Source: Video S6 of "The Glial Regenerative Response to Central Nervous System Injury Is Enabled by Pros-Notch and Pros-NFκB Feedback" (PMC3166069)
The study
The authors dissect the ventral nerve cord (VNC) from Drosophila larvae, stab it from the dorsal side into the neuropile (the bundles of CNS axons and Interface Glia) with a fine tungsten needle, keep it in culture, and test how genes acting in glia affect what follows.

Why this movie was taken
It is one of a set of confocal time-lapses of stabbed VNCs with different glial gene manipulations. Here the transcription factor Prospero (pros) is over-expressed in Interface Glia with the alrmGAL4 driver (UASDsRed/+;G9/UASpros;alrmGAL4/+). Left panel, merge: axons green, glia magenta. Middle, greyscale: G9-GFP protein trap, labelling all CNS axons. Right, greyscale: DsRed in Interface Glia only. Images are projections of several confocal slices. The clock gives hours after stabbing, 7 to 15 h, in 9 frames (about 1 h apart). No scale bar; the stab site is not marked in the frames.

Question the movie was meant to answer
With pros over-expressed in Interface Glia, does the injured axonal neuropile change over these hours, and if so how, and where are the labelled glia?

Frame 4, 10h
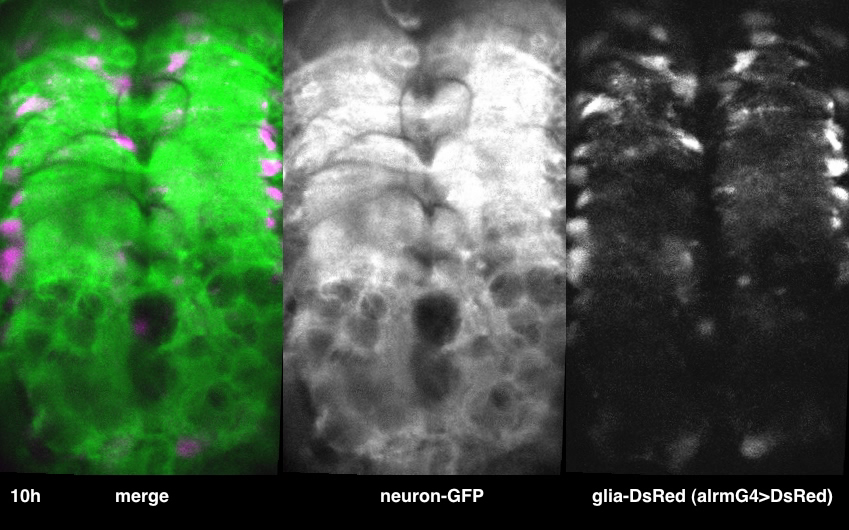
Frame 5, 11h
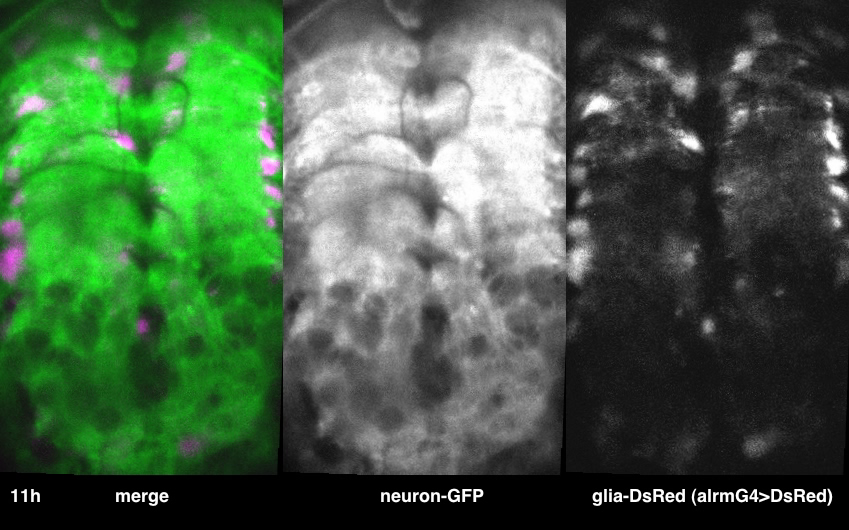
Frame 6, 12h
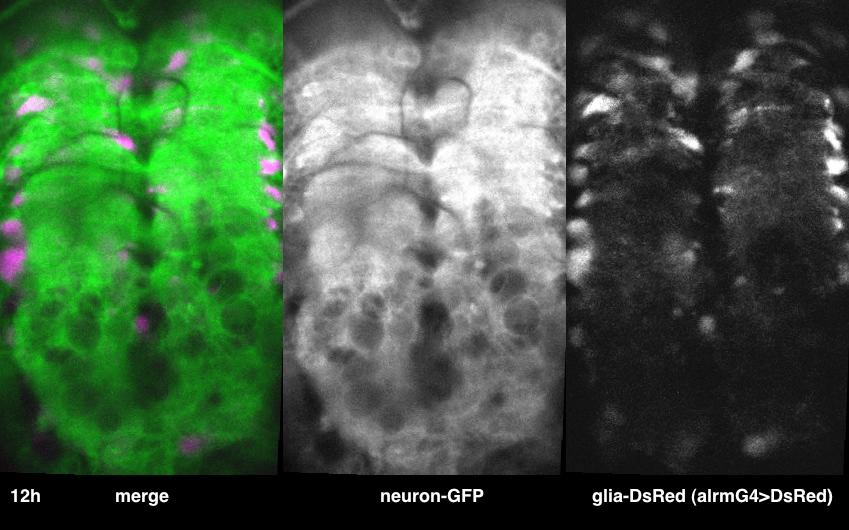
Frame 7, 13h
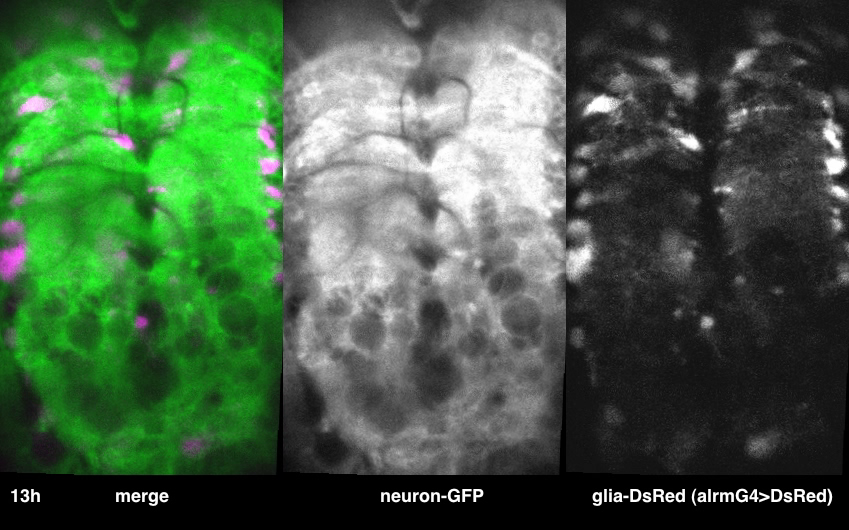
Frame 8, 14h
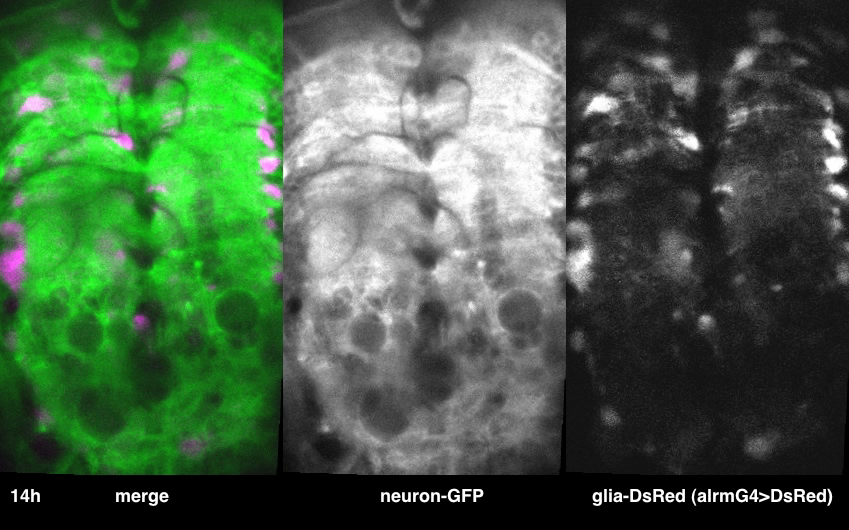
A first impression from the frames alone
Narrow longitudinal strip of weak G9-GFP advances into dense neuropile, apart from the general vacuole front. Frames: a narrow strip of falling G9-GFP appears at 10 h, deepens and lengthens along the cord to 15 h, while the neuropile beside it stays bright. From 14 h it stays dark although the round compartments next to it lose their outlines, so strip and vacuoles behave partly independently. The opposite tract shows no equally clear strip. Inference: one longitudinal fascicle may be degenerating away from the wound, or fluid may be tracking along a fascicle or glial boundary. Known: severed axons break down along their length, but this movie resolves no single axon. Shadowing by an overlying structure is the main alternative.

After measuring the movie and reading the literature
A dark lane lengthens in one wounded cord
In one injured fly larval nerve cord a narrow dark lane lengthens forward along one side over several hours; it most resembles a stretched version of the injury holes the authors already described, but its cause is untested.

The cause of this lane cannot be tested here: there are no z-slices, no labelled fascicles and no second cord over-expressing pros. An advancing lane was seen in one of five movies, in one tract.

What is seen is solid. After a stab wound the axon-rich core of the larval nerve cord fills with holes. In this cord, one narrow lane of the right tract loses G9-GFP from equality with its neighbours to about 0.6 of them between 7 and 15 h. In a scan of both tracts it is the strongest column that darkens more than both flanks; nothing in the opposite tract matches it. By 15 h it measures 61 by 21 px, within 10 degrees of the cord axis. In-plane drift is at most 2 px, although correlation with the first frame falls to 0.78.

The first reader was right that it becomes distinct at about 10 h, though raw darkening creeps forward from 7 h. It is less separate than described: it joins a compartment at its back, a transverse dark band lies beside it, and behind row 220 its contrast with the flanks hardly changes. A faint patch lay ahead of it from the start.

The likeliest reading is the known vacuolation, here stretched lengthwise. Wild-type S1 at 13 h has two elongated, axis-aligned holes at a similar distance from the midline. But these are 2 of 13 dark objects there; most compartments in S1, S2 and S5 are not aligned. Dimness at one S1 site at 4-5 h had mostly gone at 6 h, so no continuous growth is shown. The S6 lane is also shallower than those holes and lacks a clear rim. Breakdown of one fascicle therefore remains possible, as does slow focal drift. A shadow is less likely because faint DsRed in the body of the lane does not dim, but it does dim at the front tip.

The paper reports and plots expansion of lesion plus vacuoles, and Fig. 10D prints this cord with the lane visible and unmarked. The nearest later paper opened describes crush lesions that expand and glia-filled holes; others describe degeneration of severed axons. What is left as new is the shape and direction of one lane.

I score it as one more case of a known process. Orientation counts over the authors' stacks, with FasII-labelled tracts, would decide whether damage follows tracts.

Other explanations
(1) One fascicle degenerating in place (about 15%). For: narrow, axis-aligned, shallow, no rim, faint weak line ahead. Against: G9 labels all axons, no single axon resolved; lumpy; lateral band beside it. Not tested.
(2) Slow z-drift or deformation bringing a weak-G9 layer into the projection (about 12%). For: correlation falls to 0.78, sharpness varies up to 22%, pre-existing faint patch ahead of the lane; alignment by Turboreg/Stackreg is in-plane (established knowledge). Against: landmarks keep position; change is local and directional. Not excluded.
(3) Shadow from an overlying structure (about 8%). Against: relative to both flanks GFP at rows 190-205 fell 1.00 to 0.63 while DsRed went 0.88 to 0.98; at rows 205-220 0.97 to 0.64 against 0.83 to 1.09. For: at the front tip, rows 180-195, DsRed does fall, 76.6 to 62.9, and its ratio to the lateral flank from 1.41 to 1.20, so a shadow is not excluded there. DsRed is a weak haze near background.
(4) Glial process filling the lane (about 5%). For: DsRed relative to flanks at rows 205-220 rises to 1.2 at 10-12 h. Against: diffuse, no process resolved.

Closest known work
PMC3166069 (source, opened) is nearest: same cord, same expansion of lesion and vacuoles. Left as new: only the shape and direction of one dark lane in that cord, not mentioned in the passages read.
PMC5004445 (opened by passages): larval crush lesions expand then shrink and holes are filled by glial processes; no tract-aligned hole in those passages.
PMC9008705 (review, opened by passages): severed axons swell, fragment and undergo Wallerian degeneration; no lane.
PMC5565368 (opened by passages): severed adult VNC axons degenerate and are cleared; identified axons, no vacuolar strip.
PMC9939725 (opening only): degeneration spreading along human spinal tracts; distant analogy.
PMC3641668 (protocol by the same group): not available.

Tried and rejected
Bleaching as the cause: rejected by flank ratios. Large in-plane drift: rejected. Repeated frames: none. Equal strip in the opposite tract: not found, only diffuse dimming. My earlier statement that the strip begins at 7 h and not at 10 h: withdrawn; raw darkening starts at 7 h but the strip separates from its medial flank at about 10 h. Simple shadow: made less likely in the body of the lane, not at its tip. DsRed control: inside a clear vacuole at 15 h it is 24 against 31 in the ring, a small difference. General alignment of compartments: not supported by the counts. S2 segmentation print was cut off after the first frame, so later S2 frames were judged by eye. No scale bar, so no physical units.

